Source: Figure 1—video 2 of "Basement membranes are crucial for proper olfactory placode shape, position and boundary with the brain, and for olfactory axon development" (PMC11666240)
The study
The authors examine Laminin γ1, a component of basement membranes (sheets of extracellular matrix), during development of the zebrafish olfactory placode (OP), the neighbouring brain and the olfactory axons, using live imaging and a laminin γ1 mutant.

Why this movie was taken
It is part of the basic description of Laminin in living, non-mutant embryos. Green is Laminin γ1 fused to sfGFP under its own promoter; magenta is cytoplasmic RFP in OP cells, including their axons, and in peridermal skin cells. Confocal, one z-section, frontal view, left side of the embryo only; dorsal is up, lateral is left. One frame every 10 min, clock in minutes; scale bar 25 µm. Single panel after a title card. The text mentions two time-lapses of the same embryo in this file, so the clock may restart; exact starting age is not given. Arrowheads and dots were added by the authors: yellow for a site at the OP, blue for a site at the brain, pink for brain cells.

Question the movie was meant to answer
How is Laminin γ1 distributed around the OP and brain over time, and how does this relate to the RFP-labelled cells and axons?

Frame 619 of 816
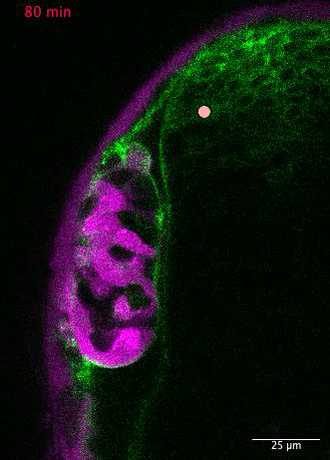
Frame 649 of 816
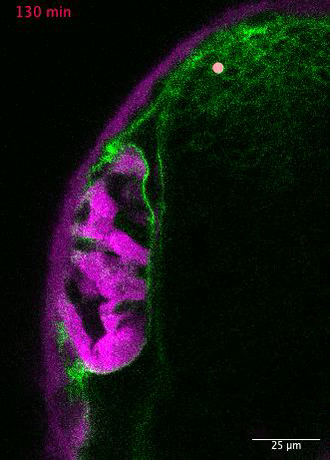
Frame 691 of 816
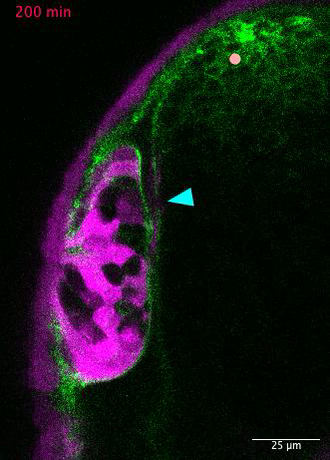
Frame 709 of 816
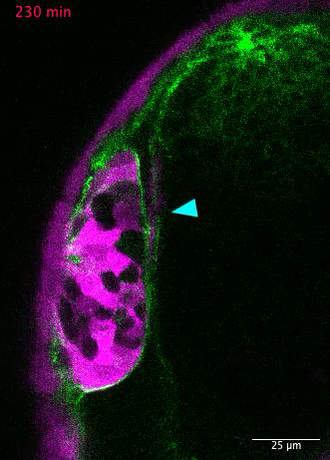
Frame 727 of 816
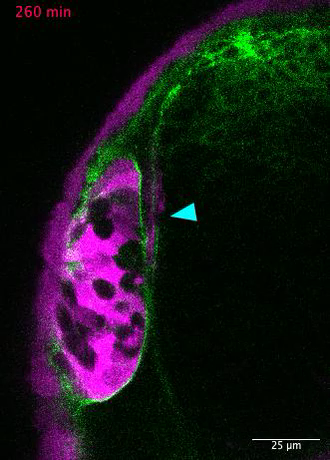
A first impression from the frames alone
RFP-positive processes run along the brain before its Laminin sheet is interrupted, the reverse of the visible order at the placodal exit. Seen: a trace of RFP lies between the sheets at about 130 min and becomes a clear strand by 140-160 min. The brain Laminin weakens only at about 190 min and is interrupted at 200 min with RFP in the gap. In the first series the placodal sheet breaks at 70-80 min, long before RFP is visible in or beyond it. Inference: arriving axons may trigger or permit the brain opening, while the placodal opening may be made by other cells or by earlier unlabelled axons. The exit order is weak because RFP is only switching on then. A weak haze on the brain side from 140-160 min could mean an earlier entry at another depth.

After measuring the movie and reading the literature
Smell axons reach brain before visible sheet gap
In two of two fish embryos filmed in one or two optical slices, red smell-cell fibres lie beside the brain about an hour or more before a clear hole is seen in its Laminin sheet, but the claimed opposite order at the nose-side exit does not hold, and nothing here shows that fibres make the hole.

Two tests that would settle this cannot be run: no z-stack exists at 130-200 min of the entry series, and nothing manipulates the axons. Order is seen; cause is not.

Olfactory axons must cross two Laminin sheets, one around the placode and one around the brain. The first reader said RFP runs along the brain before its sheet opens, and that the placodal exit shows the reverse.

The first half holds in plane, in 2 of 2 embryos. Here RFP between the sheets rises from 10-20 to 28 grey levels at 130 min and 48 at 150 min. The weakest stretch of brain Laminin stays at 0.58-0.93 of the median to 180 min, then falls to 0.28 at 200 min. In video 3 RFP is between the sheets from 0 min and the sheet first falls to 0.28 at 90 min.

The lag is probably not a wait at a closed door. From 140 min a separate RFP peak lies on the brain side of a still bright sheet; at 130 min it is absent although the lateral strand is there, which argues against bleed. In video 3 too, medial RFP reads 67-75 before the gap, though at low resolution. The stack ending the exit series, nominally 27 hpf, shows the bundle already at the brain sheet in deeper slices while anterior slices have little. So 130 min is arrival in this plane. Laminin is fainter there, but that stack does not prove a hole. Several gaps exist in the end-point stack. An earlier crossing at another depth remains an inference.

The second half fails in this embryo. From 10 to 80 min a weak RFP body lies between the placodal and brain sheets, 14-23 grey levels against about 1 in brain, and a bright cell's process touches the placodal sheet from about 30 min, both before the 70-80 min break. The body is unidentified and about 10 um from the arrowhead; the break time itself is insecure. Axon tips held at the brain surface at these stages are described in PMC5561127.

The source paper states the main point: growth between the sheets, a brain opening concomitant with axon arrival, possible degradation or displacement, and an exit formed by incomplete assembly (Fig. 1). Spinal pioneer axons forcing entry are a tested analogue (PMC6362287). What is left is an unplotted in-plane lag, most simply a single-section effect.

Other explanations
1. Axons wait about an hour at an intact sheet, then open it. For: in-plane lag in 2 of 2 embryos. Against: medial RFP from 140 min here, medial readings at 40-60 min in video 3, bundle at other depths at 27 hpf. About 12%.
2. The sheet thins independently (stretch, brain flexure) and axons use the gap. For: the sheet's median falls from about 60-88 to 55-60 before the gap; the gap drifts relative to the landmark. Against: a sharp local minimum appears beside RFP. About 10%.
3. Gap or strand moves into the plane. Cannot be excluded in one z-section and is part of the best explanation.
4. Colour bleed or compression. The red line on the Laminin ridge is bleed (present from 20 min), but the +2/+3 px peak is absent at 130 min with similar lateral RFP. Under 10%.
5. Exit opened by other cells or by unlabelled axons. RFP medial to the placodal sheet from 10 min removes the stated premise but does not show what makes the exit.

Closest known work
PMC11666240 (source, opened): nearest; same sequence, same causal suggestion and same exit/entry contrast. It calls opening and arrival concomitant; left as new is only an in-plane lag of about an hour, probably a single-section effect.
PMC5561127 (passages opened): placodal axon tips are attached to the brain surface during coalescence, so placodal RFP near the brain before the exit is visible is expected; no Laminin gap timing in the passages read.
PMC6362287 (passages opened): zebrafish DRG pioneer axons stall at the cord boundary and use invadopodia to enter, with morphology switching within about 100 min; another site, and no Laminin sheet imaged in the passages read.

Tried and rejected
Knot tracking jumped in a few frames, so a quadratic fit was used. High readings at 10 min and the ventral medial 53.5 at 200 min are trace errors. The placodal-sheet minimum is unstable and gives no break time. Video 3 tracing is low resolution and fails dorsally at 150 min. The 27 hpf stack was tried as proof of an earlier hole and shows only weaker Laminin with overlapping RFP. Searches 18, 19 and 30 found only the source as a direct match; 20 gave the spinal analogue; 31 added none.

